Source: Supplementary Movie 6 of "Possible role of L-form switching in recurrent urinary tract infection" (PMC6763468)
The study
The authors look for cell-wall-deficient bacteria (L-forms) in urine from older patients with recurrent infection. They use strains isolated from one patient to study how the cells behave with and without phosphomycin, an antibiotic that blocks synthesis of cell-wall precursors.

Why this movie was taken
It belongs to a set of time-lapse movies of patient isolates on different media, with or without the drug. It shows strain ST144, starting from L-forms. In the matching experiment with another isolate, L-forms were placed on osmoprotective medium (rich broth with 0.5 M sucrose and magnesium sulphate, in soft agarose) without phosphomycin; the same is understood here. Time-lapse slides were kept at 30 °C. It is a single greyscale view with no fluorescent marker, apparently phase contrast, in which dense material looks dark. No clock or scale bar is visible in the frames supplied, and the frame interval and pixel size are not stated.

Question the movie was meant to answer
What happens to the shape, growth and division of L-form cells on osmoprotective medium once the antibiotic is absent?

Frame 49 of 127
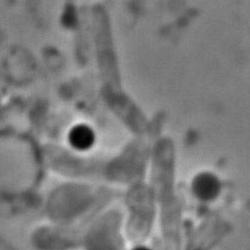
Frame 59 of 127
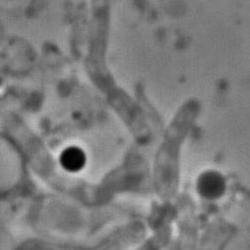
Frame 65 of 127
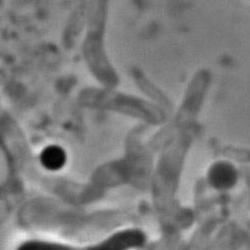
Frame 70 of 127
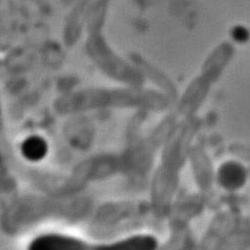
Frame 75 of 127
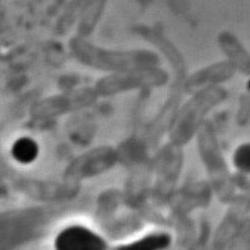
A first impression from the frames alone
A tube clearly narrower than a rod keeps elongating for about 60 frames. The arm starts as a short spike at the point where the irregular cell meets the two daughter rods (frames 44-49). It becomes a slender, evenly wide process by frames 62-65, then a long bowed filament by frames 75-83, and is still tapered at frames 94-105. By eye it is well below rod width and does not round up, bead or retract, although its neighbours swing and let go of it. A soft sphere should round up, and a reverting cell should settle near rod width, so a stable thinner tube is unexpected. Guesses: wall synthesis at an abnormally small radius, a membrane tube stabilised by a partial wall, or a flattened sheet seen edge-on.

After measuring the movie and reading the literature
Slender arm grows as bacterium rebuilds its wall
In one reverting wall-less E. coli cell, one arm grew out about a quarter thinner than the rods beside it and lengthened at a rod-like rate, which looks like ordinary regrowth from a narrow bud, though no wall was labelled.

The tests this finding most needs, a wall label and a z-stack, do not exist for this movie, so whether the arm is walled is untested. What can be seen is its shape, width and growth, in one cell.

When phosphomycin is removed, wall-less E. coli must rebuild a rod from a shapeless body. Here one irregular ST144 cell sends a spike between two rods at frames 44-46. It lengthens into a bowed, even arm until the tip leaves the field at about frame 83-84. Growth is therefore visible for about 37 frames, not 60. After frame 94 the base spreads into a web and the arm can no longer be identified with confidence.

The arm is thinner than most rods, by a modest amount. Over seven frames its median width is 13 px, against 16.4 px for rods by half-maximum and 18.5 px by steepest edge; one rod reading of 12 px overlaps it. Most other broad arms in the movie are rod-wide or wider. The arm's edges are about as sharp as those of rods, so it is not a rod out of focus. Its length doubles in about 18 frames, a neighbouring rod's in about 15, with overlapping uncertainty.

Movie 3, the matching experiment in ST782, gives only partial support. Of four measured arms on its Y-shaped cell, one was clearly thin, at 10.5-11.5 px in frames 48-52, and it thickened to 14 px by frame 57. Thinness can thus be an early stage that passes. Two movies with drug showed no steady thin tube in sampled frames.

The simplest explanation is ordinary reversion from a narrow bud. B. subtilis gives a precedent: round cells emit rods from small bulges, and bulge and rod widths match. That the spike set this arm's width is inferred, since the spike was too small to measure well. An unevenly rebuilt lobe fits almost as well. A pulled membrane tether is less likely, because the free tip advances with nothing visible pulling it.

The source paper already reports 'appendages protruding in different directions' and elongating tubular cells. Fig. 4c shows the thin arm of Movie 3, and the text says ST144 behaved similarly. It gives no arm width in the passages read. What is left is a width measurement on one arm of one cell, weakened by the Movie 3 arm that thickened. I score it low.

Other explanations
1. Lobe with partly rebuilt or uneven wall, thinner for a time, about 14%. For: web from frame 96, thickening arm in Movie 3. Not separable from the best explanation without wall label.
2. Soft membrane tube or tether, about 10%. For: low contrast, late fading. Against: free tip advances into open medium with nothing visible pulling it, even width, rod-like growth, no beading in sampled frames.
3. Flattened sheet on edge, or tilted or hidden rod of normal width, about 5%. Against: sharp edges, both sides open along much of the arm, steady width while it swings. No z-stack.
4. Two cell edges or a phase halo, about 1%. Against: free dark tip seen repeatedly from 46 to 82.

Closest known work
Nearest: PMC5854468 (Hussain 2018, opened): round B. subtilis cells emit rapidly growing rods from small bulges, with bulge and rod widths highly similar (n = 33). Same: local outgrowth as a tube. Differs: another species, depleted of TagO or Pbp2a, not E. coli L-forms. Left as new: only a width measurement on one thin arm of a reverting E. coli cell.
PMC6763468 (source, opened): reports the appendages, gives no width.
PMC7991099 (opened by keyword): E. coli L-forms return to rods after drug removal, including fosfomycin; small rod or oval cells, no slender arm in passages read.
PMC3989771 (opened by keyword): B. subtilis L-forms form rods without template; no protrusion width in passages returned.
PMC4471898 (abstract only): compressed E. coli recover rod shape.
Billings 2014 and Ranjit & Young 2013 are leads, not found by search and untested.

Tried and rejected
Defocused rod (edge sharpness): not supported. Abnormal elongation rate: not shown, but the comparison is one arm and one rod. Following the arm through 94-109: identity lost. Stable thinness as a general feature: rejected; the Movie 3 arm thickened and most arms were rod-wide. My first report called Movie 3 a plain repeat; narrowed after measuring all four arms. Failed fits at arm frames 62, 74, 96 and some rods are not used; readings at Movie 6 frames 70, 80, 91 and 125 had errors of about 3 px or disagreed by method. Short bodies at 95-105 measure 12.5-14.4 px, link to the arm unclear. Searches 18-20, 25, 30-32 found no sub-rod-width arm in E. coli L-forms; they cover open titles and abstracts only.

